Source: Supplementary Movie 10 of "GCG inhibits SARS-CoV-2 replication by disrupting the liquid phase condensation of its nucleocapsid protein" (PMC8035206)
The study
The authors mix purified N protein with RNA in a dish, and also express N in human cells, to ask whether N and RNA separate from solution into liquid droplets, and which parts of the protein matter. N has an NH2-terminal RNA-binding domain (NTD), a COOH-terminal dimerization domain (CTD) and disordered regions.

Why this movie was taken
It is one of a set comparing full-length N with truncated versions under the same conditions. There are no cells. This one uses ΔNTD, N lacking the NTD, made in E. coli and fused to the fluorescent protein mEGFP (20 µM), with a 60-nt viral RNA labelled with Cy5 (100 ng/µl). The assay buffer is phosphate with 150 mM NaCl, pH 6.5, in a glass-bottom dish. mEGFP reports the protein and Cy5 the RNA; which channels are displayed is not stated. Single panel; the red clock runs from 0 to about 31 min, 32 frames, about 1 min apart. No scale is given for the movie.

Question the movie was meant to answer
How is the fluorescence of this truncated protein and RNA mixture distributed over time, and does it change?

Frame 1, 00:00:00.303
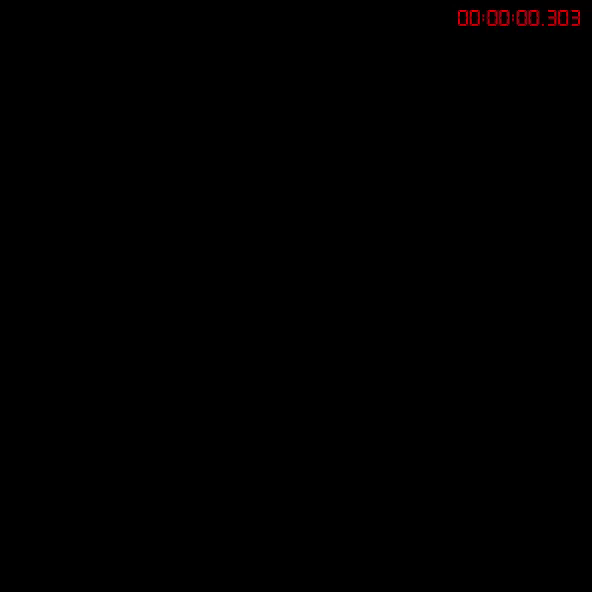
SARS-CoV-2 N protein packages the viral genome by gripping RNA at several sites: the folded NTD, the CTD that pairs N molecules into dimers, and the positively charged disordered regions. In other work, that multivalency lets full-length N and RNA crosslink into a network that separates from solution as protein-rich liquid droplets, favoured when opposite charges are near balance and weakened by salt. ΔNTD lacks one RNA-binding surface but should still dimerize and bind RNA through what remains. The test is whether those contacts suffice for 20 µM ΔNTD-mEGFP to condense with the 60-nt Cy5-RNA at 150 mM NaCl and pH 6.5, or whether the NTD is needed.

At the start of the recording, the protein and RNA show no detectable condensates: across the whole displayed field nothing registers except the clock in one corner. In the companion movie of full-length N with the same protein and RNA concentrations, about half a dozen droplets carrying both mEGFP and Cy5 are already present at this point, so ΔNTD lacks the droplets that intact N has at once. Whether ΔNTD is dissolved is less clear. The field between the full-length droplets is just as black, so a display of that kind can hide a dilute pool, yet the companion mixtures of NTD alone and of ΔCTD do glow evenly. Display range, focal plane or a missing sample therefore remain possible.

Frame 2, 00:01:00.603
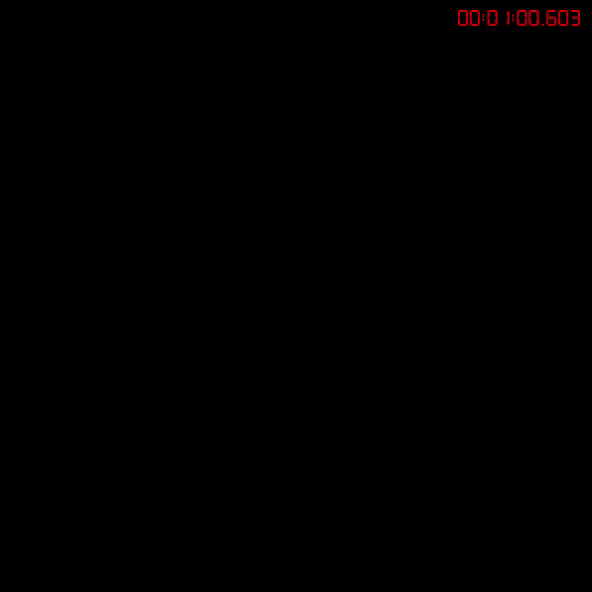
The ΔNTD protein and RNA show no detectable change over this first minute: no condensate appears anywhere in the field, and only the clock advances. Protein-RNA binding usually settles within seconds, and the full-length protein shows how fast condensation can go in this assay: in its companion movie, droplets rise from about half a dozen to about eleven over the same minute. ΔNTD shows none, which is evidence against equally rapid condensation if the sample is in focus and displayed on a similar scale. It would fit ΔNTD dimers carrying RNA as small soluble complexes, with too few bridging contacts to build a network, but that is a guess. Clusters below the resolution limit, or a slow nucleation step, would look the same.

Because no even mEGFP glow is visible either, the dark field cannot separate a dissolved mixture from one that is simply not being displayed.

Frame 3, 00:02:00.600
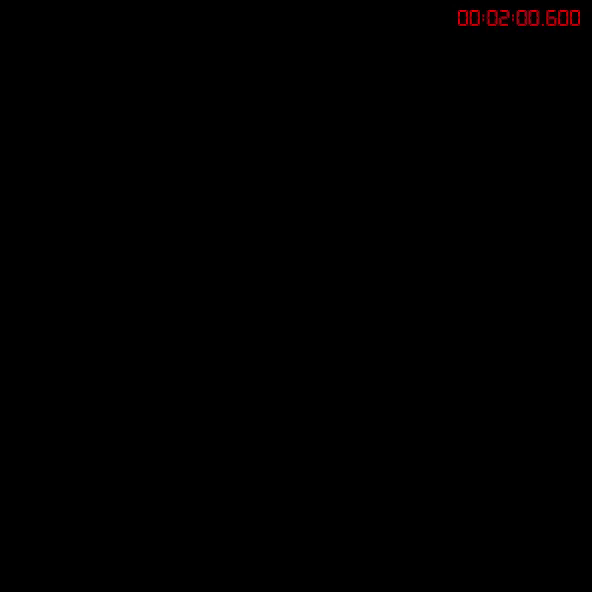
The ΔNTD protein and RNA again show no visible change between one and two minutes: no droplet, aggregate or network appears, and the only difference is the advancing clock. If submicrometre condensates had formed at the start, this extra minute would have given them time to collide and fuse, so a growing population might have begun to show. None does, which would fit small soluble protein-RNA complexes that do not crosslink further, though that remains a guess.

Other work does not predict one outcome. N lacking only its NTD condensed with RNA about as well as the full-length protein at 50 µM and low salt (PMC7737613), and the 175–419 fragment, which lacks the amino-terminal arm as well, condensed with a 17-nt RNA (PMC7820290). In another laboratory the same fragment failed to condense with a 1,000-nt viral RNA even at 7.2 µM (PMC10605006). Whether ΔNTD condenses therefore seems to depend on protein, RNA and salt.

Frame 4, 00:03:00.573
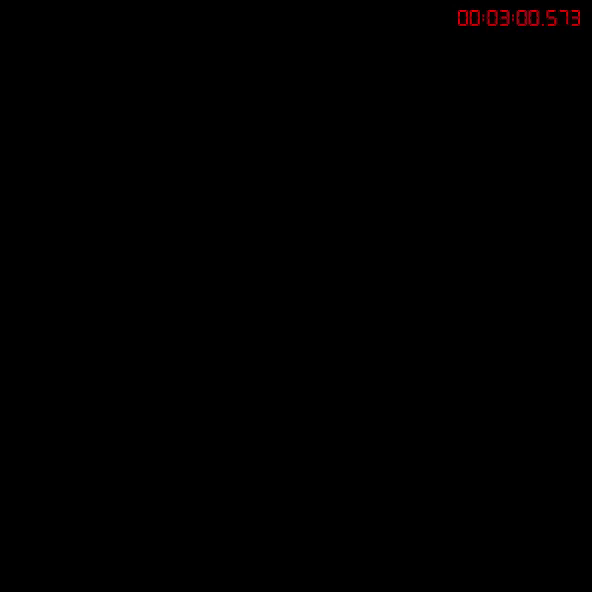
The ΔNTD protein and RNA show no visible change between two and three minutes: no droplet, aggregate or network appears, and only the clock advances. If the sample is in view, the protein and RNA have not gathered into anything bright enough to register, so any complexes they form probably remain small and dispersed.

Condensates typically concentrate their protein many-fold over the surrounding solution, and in the companion movie of full-length N the solution between the droplets is also black. Evenly dissolved ΔNTD could therefore look black if it were displayed on that scale. Against this, ΔCTD at the same 20 µM glows evenly across its field in its own movie. Either the display range differs between the recordings, or little ΔNTD-mEGFP lies in this focal plane; these frames cannot say which.

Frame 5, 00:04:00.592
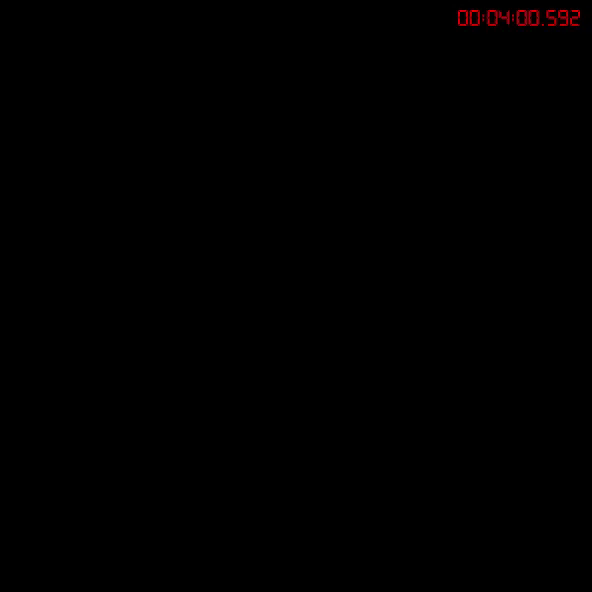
The ΔNTD protein and RNA show no visible change between three and four minutes: no droplet, aggregate or network appears, and only the clock differs. If the sample is in view, neither component has gathered into a body bright enough to register, so the remaining contacts, CTD dimerization and the charged disordered regions, have not visibly built a condensed phase so far.

The short RNA is not a sufficient reason by itself. Full-length N condenses with this same 60-nt RNA, with nearly twenty droplets by four minutes in its companion movie, and elsewhere N condensed with RNA of only 17 nt (PMC7820290). A short strand has room for only a few N molecules, so it might still matter in combination with the lost NTD by leaving too few bridges, but that is a guess the frames cannot test. Slow nucleation, clusters too small or dim to see, and a signal that is not displayed all remain possible.

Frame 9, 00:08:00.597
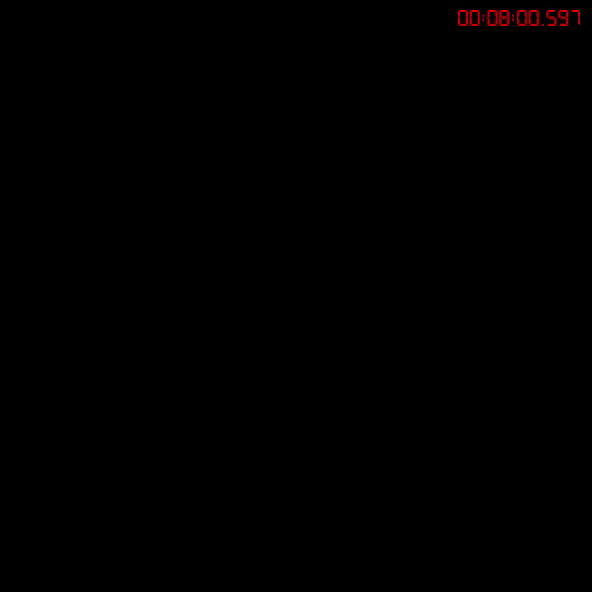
The ΔNTD protein and RNA show no visible change between four and eight minutes: no droplet, aggregate or network appears at any of the one-minute time points, and only the clock advances. If the sample is in view, any protein-RNA complexes have stayed too small or too dim to register, with no sign of a slow build-up.

The longer wait matters mainly for settling. By a rough estimate, droplets about 2 µm across and slightly denser than the buffer would sink some tens of micrometres in eight minutes, so condensates formed just above the glass should by now be reaching it. In the companion movie of full-length N, new droplets do turn up already round and sizeable from one frame to the next, probably by settling, and there are around thirty by eight minutes. The absence of such arrivals would fit ΔNTD and RNA staying dissolved, but with no mEGFP or Cy5 signal to confirm the sample is displayed, the need for the NTD is not established here.

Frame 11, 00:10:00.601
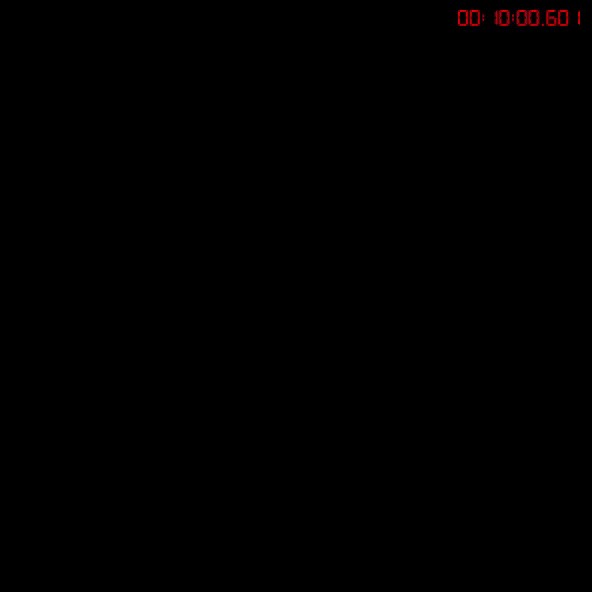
The ΔNTD protein and RNA show no visible change between eight and ten minutes: no droplet, aggregate or network appears, and only the clock advances. If the sample is in view, the mixture still has no condensed phase bright enough to register, which fits small dissolved complexes but does not establish them.

The mixing ratio offers one possible reason. At 100 ng/µl, a 60-nt RNA is about 5 µM, so there are roughly four proteins per strand and about 15 RNA phosphates per protein. Counting charged residues, full-length N-mEGFP carries about 17 net positive charges, close to balance, while ΔNTD-mEGFP carries about 13, or about 9 if the amino-terminal arm is removed too. Losing the NTD may therefore tip the mixture from near balance toward RNA excess, as well as removing a binding surface. The shift is modest, so a charge effect on droplet formation is a guess; testing it would need different protein-to-RNA ratios.

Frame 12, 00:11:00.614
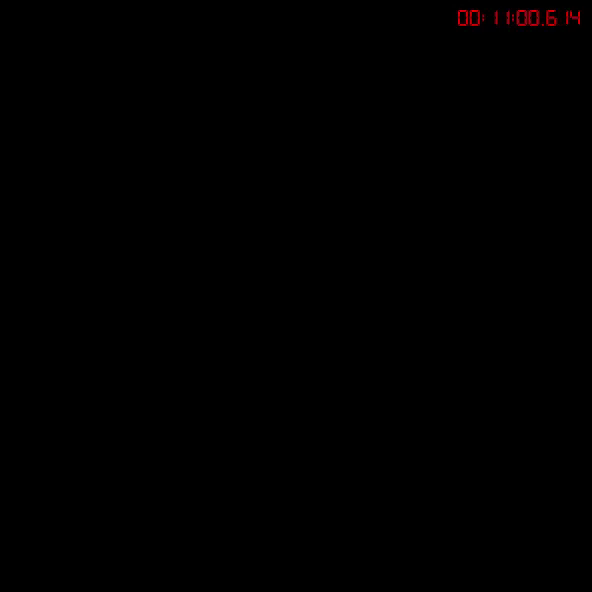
The ΔNTD protein and RNA show no visible change between ten and eleven minutes: no droplet, aggregate or network appears, and only the clock advances. If the sample is in view, no condensed phase bright enough to register has emerged, although full-length N in its companion movie has more than fifty droplets by now. Having fewer RNA-binding contacts per dimer could account for that difference as well as a small shift in charge balance could, and these frames cannot choose between them. The missing mEGFP and Cy5 signal still prevents a firm reading of the phase state.

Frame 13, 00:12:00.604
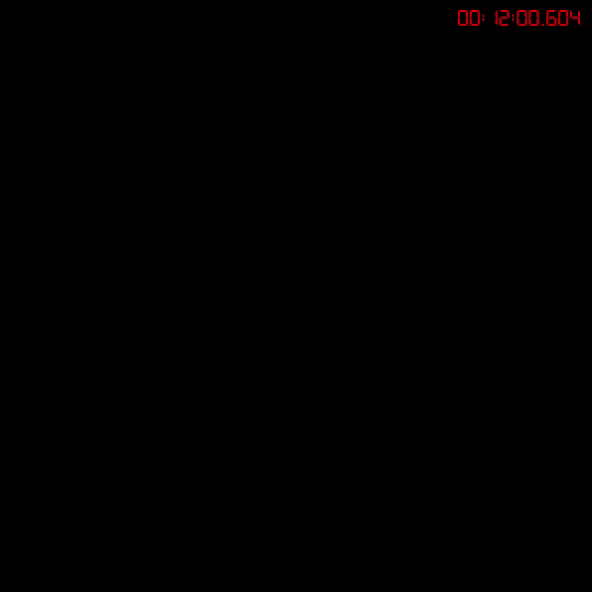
The ΔNTD protein and RNA show no visible change between eleven and twelve minutes: no droplet, aggregate or network appears, and only the clock advances. If the sample is in view, the contacts left without the NTD have still produced no condensed phase bright enough to register. Small dissolved complexes that exchange partners without linking into a larger network would fit, but that is a guess. With no mEGFP or Cy5 signal to show that the sample is displayed, another dark minute adds little, and the frames still cannot show whether the NTD is required.

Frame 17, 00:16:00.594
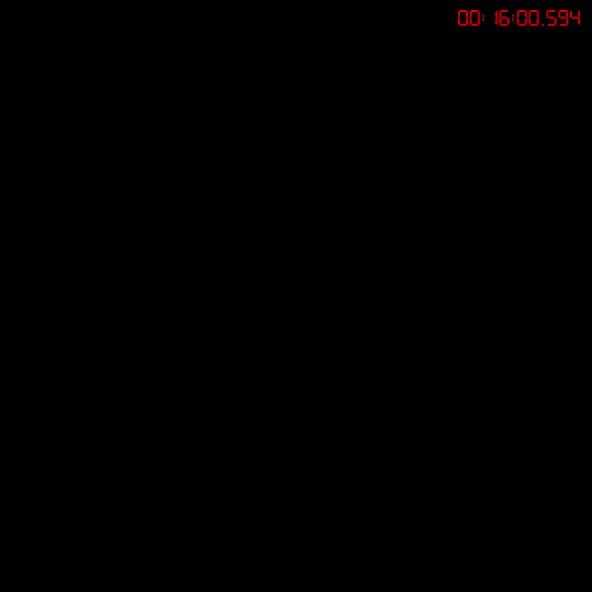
The ΔNTD protein and RNA show no visible change between twelve and sixteen minutes: no droplet, aggregate or network appears at any of the one-minute time points, and only the clock advances.

If the sample is in view, lack of encounters is an unlikely reason. At 20 µM, proteins and RNA should meet many times a second, so they have had ample chance to link up, and full-length N in its companion movie has formed about eighty droplets by this time. A mixture still dissolved after sixteen minutes would more probably be below its threshold for phase separation at 150 mM NaCl, and a construct near that threshold might condense under some conditions and not others, as the conflicting reports from other laboratories suggest. That is a guess: a mixture just past the threshold can stay dissolved for a long time before droplets nucleate, and clusters too small or dim to register remain possible. With no mEGFP or Cy5 signal confirming that the sample is displayed, the role of the NTD stays unresolved.

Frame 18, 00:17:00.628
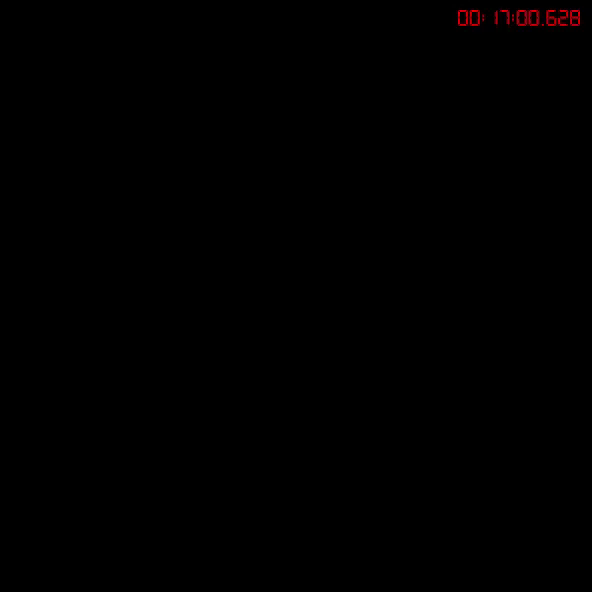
The ΔNTD protein and RNA show no visible change between sixteen and seventeen minutes: no droplet, aggregate or network appears, and only the clock advances. If the sample is in view, neither component has gathered into a body bright enough to register, so this minute gives no sign of late nucleation. That still fits small, dissolved protein-RNA complexes held below the threshold for phase separation, though this remains a guess. With no mEGFP or Cy5 signal to confirm that the sample is displayed, one more dark minute does not strengthen the case that N needs its NTD to condense with this RNA.

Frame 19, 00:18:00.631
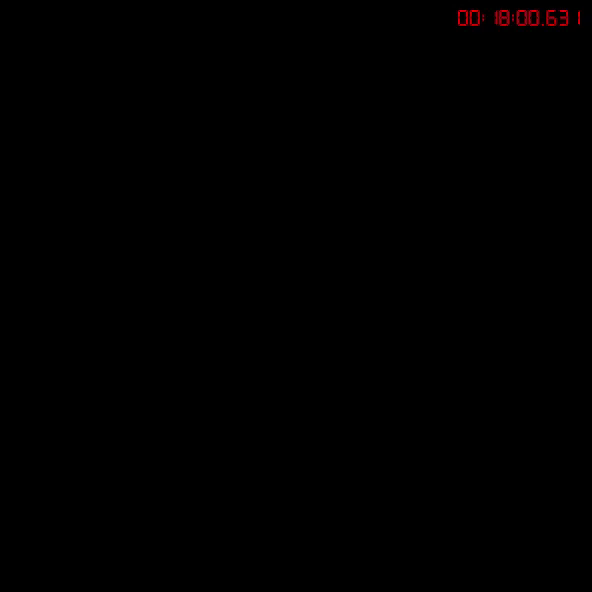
The ΔNTD protein and RNA show no visible change between seventeen and eighteen minutes: no droplet, aggregate or network appears, and only the clock advances. If the sample is in view, the CTD and the charged disordered regions have still not gathered protein and RNA into a body bright enough to register, which fits small dissolved complexes but remains a guess. Clusters too small or dim to see would look the same. With no mEGFP or Cy5 signal to confirm that the sample is displayed, this minute leaves the need for the NTD unresolved.

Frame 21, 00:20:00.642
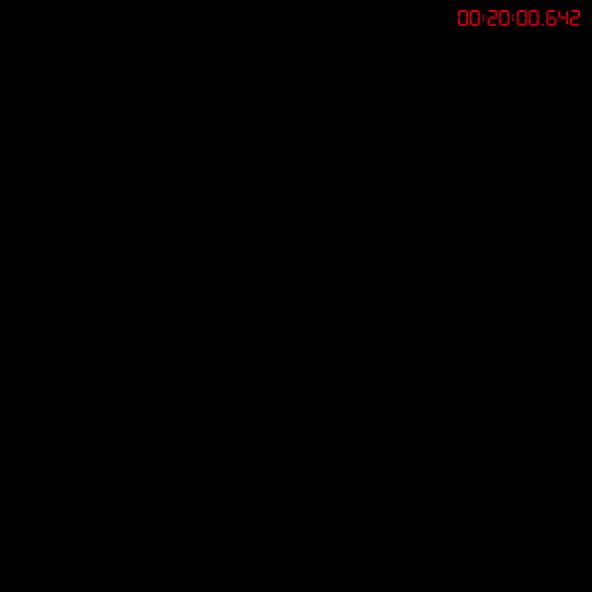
The ΔNTD protein and RNA show no visible change between eighteen and twenty minutes: no droplet, aggregate or network appears at any of the one-minute time points, and only the clock advances. If the sample is in view, neither a liquid phase nor an aggregate has produced a body bright enough to register, which fits ΔNTD remaining soluble, probably as dimers carrying RNA in small complexes. That is a guess, since dim or submicrometre clusters would look the same.

The companion movie of the CTD alone urges caution: its field is just as black until about twenty minutes, when a body carrying mEGFP appears at its edge. A black field in this set can therefore come from a mixture that does contain condensed material, just outside the view or yet to arrive. The need for the NTD remains unresolved.

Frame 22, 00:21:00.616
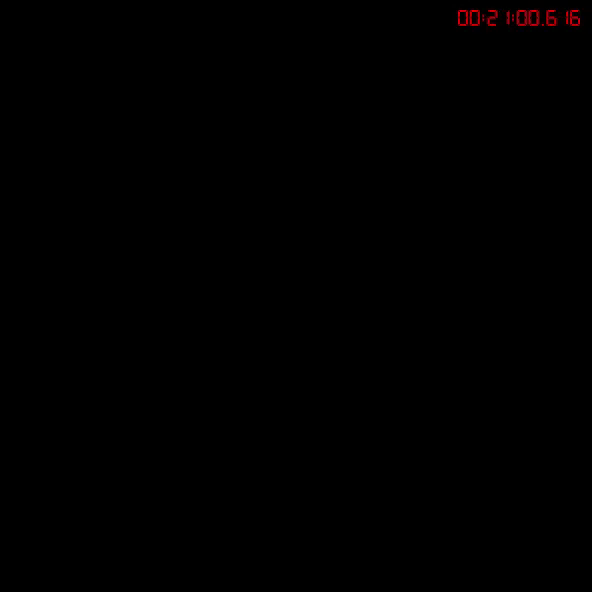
The ΔNTD protein and RNA show no visible change between twenty and twenty-one minutes: no droplet, aggregate or network appears, and only the clock advances. If the sample is in view, the contacts left without the NTD have still not gathered protein or RNA into a body bright enough to register, which fits small dissolved complexes but remains a guess. With no mEGFP or Cy5 signal to confirm that the sample is displayed, the need for the NTD remains unresolved.

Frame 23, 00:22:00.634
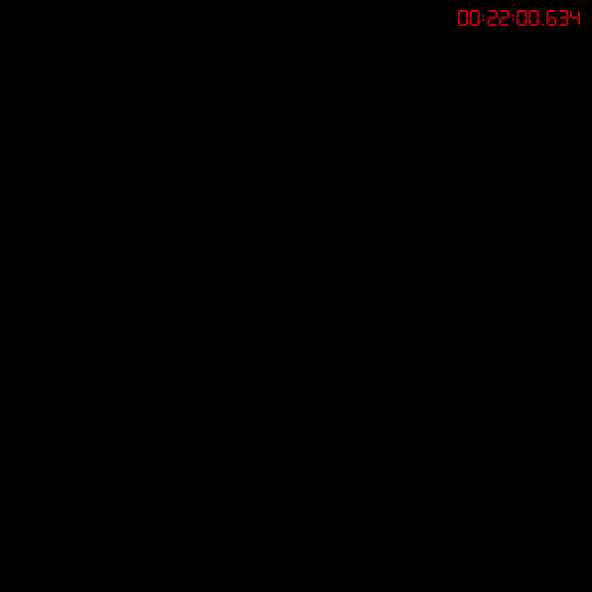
The ΔNTD protein and RNA show no visible change between twenty-one and twenty-two minutes: no droplet, aggregate or network appears, and only the clock advances. If the sample is in view, CTD pairing and the charged disordered regions have still not gathered protein or RNA into a body bright enough to register. That fits small dissolved complexes below the threshold for phase separation, which is a guess, and clusters too small or dim to see would look the same. With no mEGFP or Cy5 signal to confirm that the sample is displayed, this minute does not show whether N needs its NTD to condense with this RNA.

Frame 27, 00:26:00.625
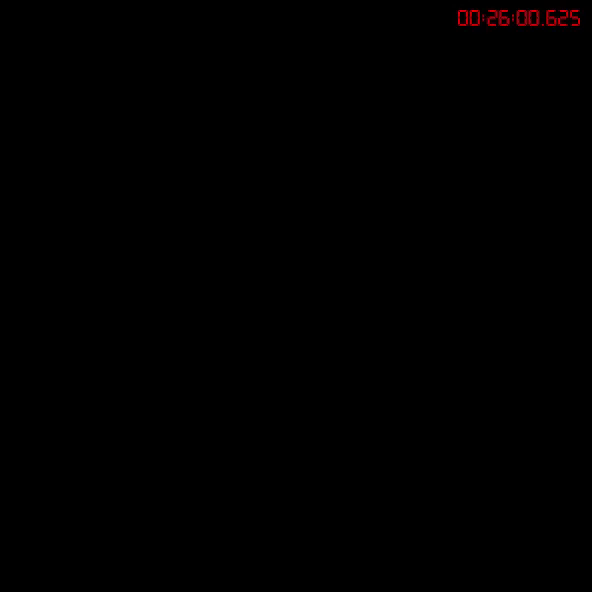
The ΔNTD protein and RNA show no visible change between twenty-two and twenty-six minutes: no droplet, aggregate or network appears at any of the one-minute time points, and only the clock advances. If the sample is in view, no condensed phase bright enough to register has emerged late. That still fits CTD-paired dimers and short RNA strands held in small dissolved complexes, with too few contacts per complex to link into a network, though this is a guess.

Clusters too small or dim to see would look the same. With no mEGFP or Cy5 signal to confirm that the sample is displayed, these four minutes add time but no new kind of evidence, and whether N needs its NTD to condense with this RNA remains unresolved.

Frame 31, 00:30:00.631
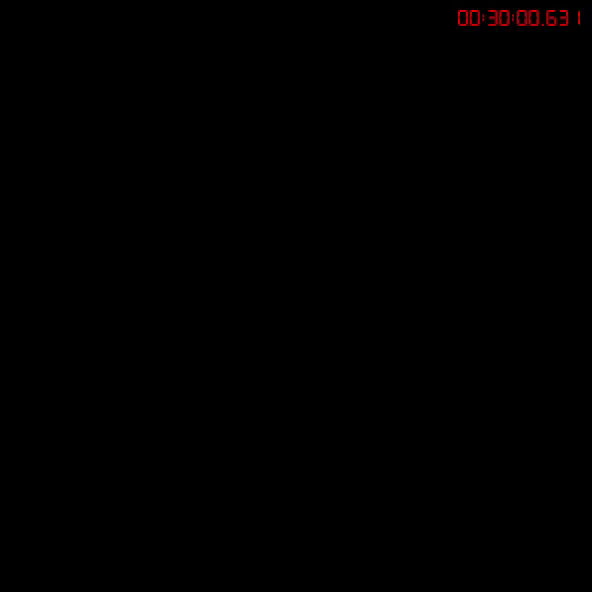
The ΔNTD protein and RNA show no visible change between twenty-six and thirty minutes: no droplet, aggregate or network appears at any of the one-minute time points, and only the clock advances. Over half an hour, the whole displayed field has shown no condensed phase that forms, grows or dissolves, whereas full-length N in its companion movie has by now filled about two fifths of its field with fused and growing droplets that carry both mEGFP and Cy5.

The simplest reading is that ΔNTD does not form droplets as intact N does under these conditions, and that ΔNTD and RNA remain dispersed, probably as small complexes in which CTD pairing and the charged disordered regions bind RNA without linking it into a network. The dispersed state is a guess, because no mEGFP or Cy5 signal confirms that the sample is displayed and clusters too small or dim to see would look the same. A firm need for the NTD would require both movies to be shown at the same focus and display settings.

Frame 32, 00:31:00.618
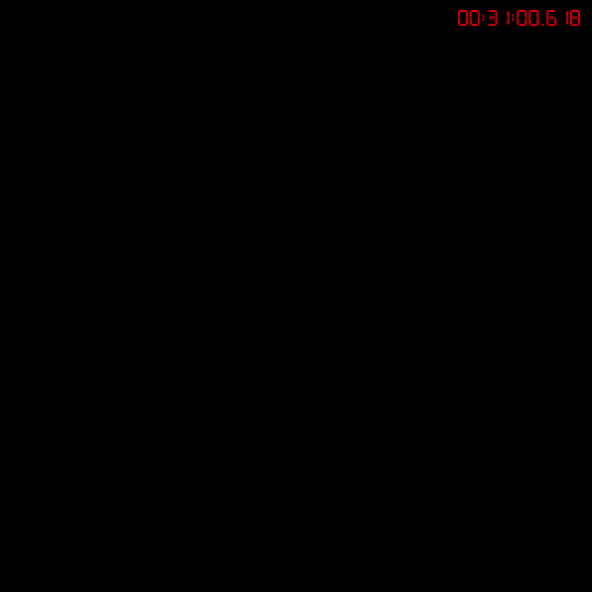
The ΔNTD protein and RNA show no visible change in this last minute: no droplet, aggregate or network appears, and only the clock advances. The recording therefore ends at about 31 minutes as it began, with a field that is black throughout. If the sample is in view, the protein and RNA most probably stayed dispersed, with CTD pairing and the charged disordered regions making too few bridges between short RNA strands to build a condensed phase. That is still a guess, and clusters too small or dim to register would look the same.

Full-length N forms abundant droplets in its companion movie, so the missing control is now proof that ΔNTD-mEGFP and Cy5-RNA were present here, for example raw images scaled to reveal a dissolved glow like the one ΔCTD shows. Even then, the result would show a need for the NTD only at this concentration, salt and RNA length, since N lacking the NTD has condensed with RNA under other conditions (PMC7737613, PMC7820290).

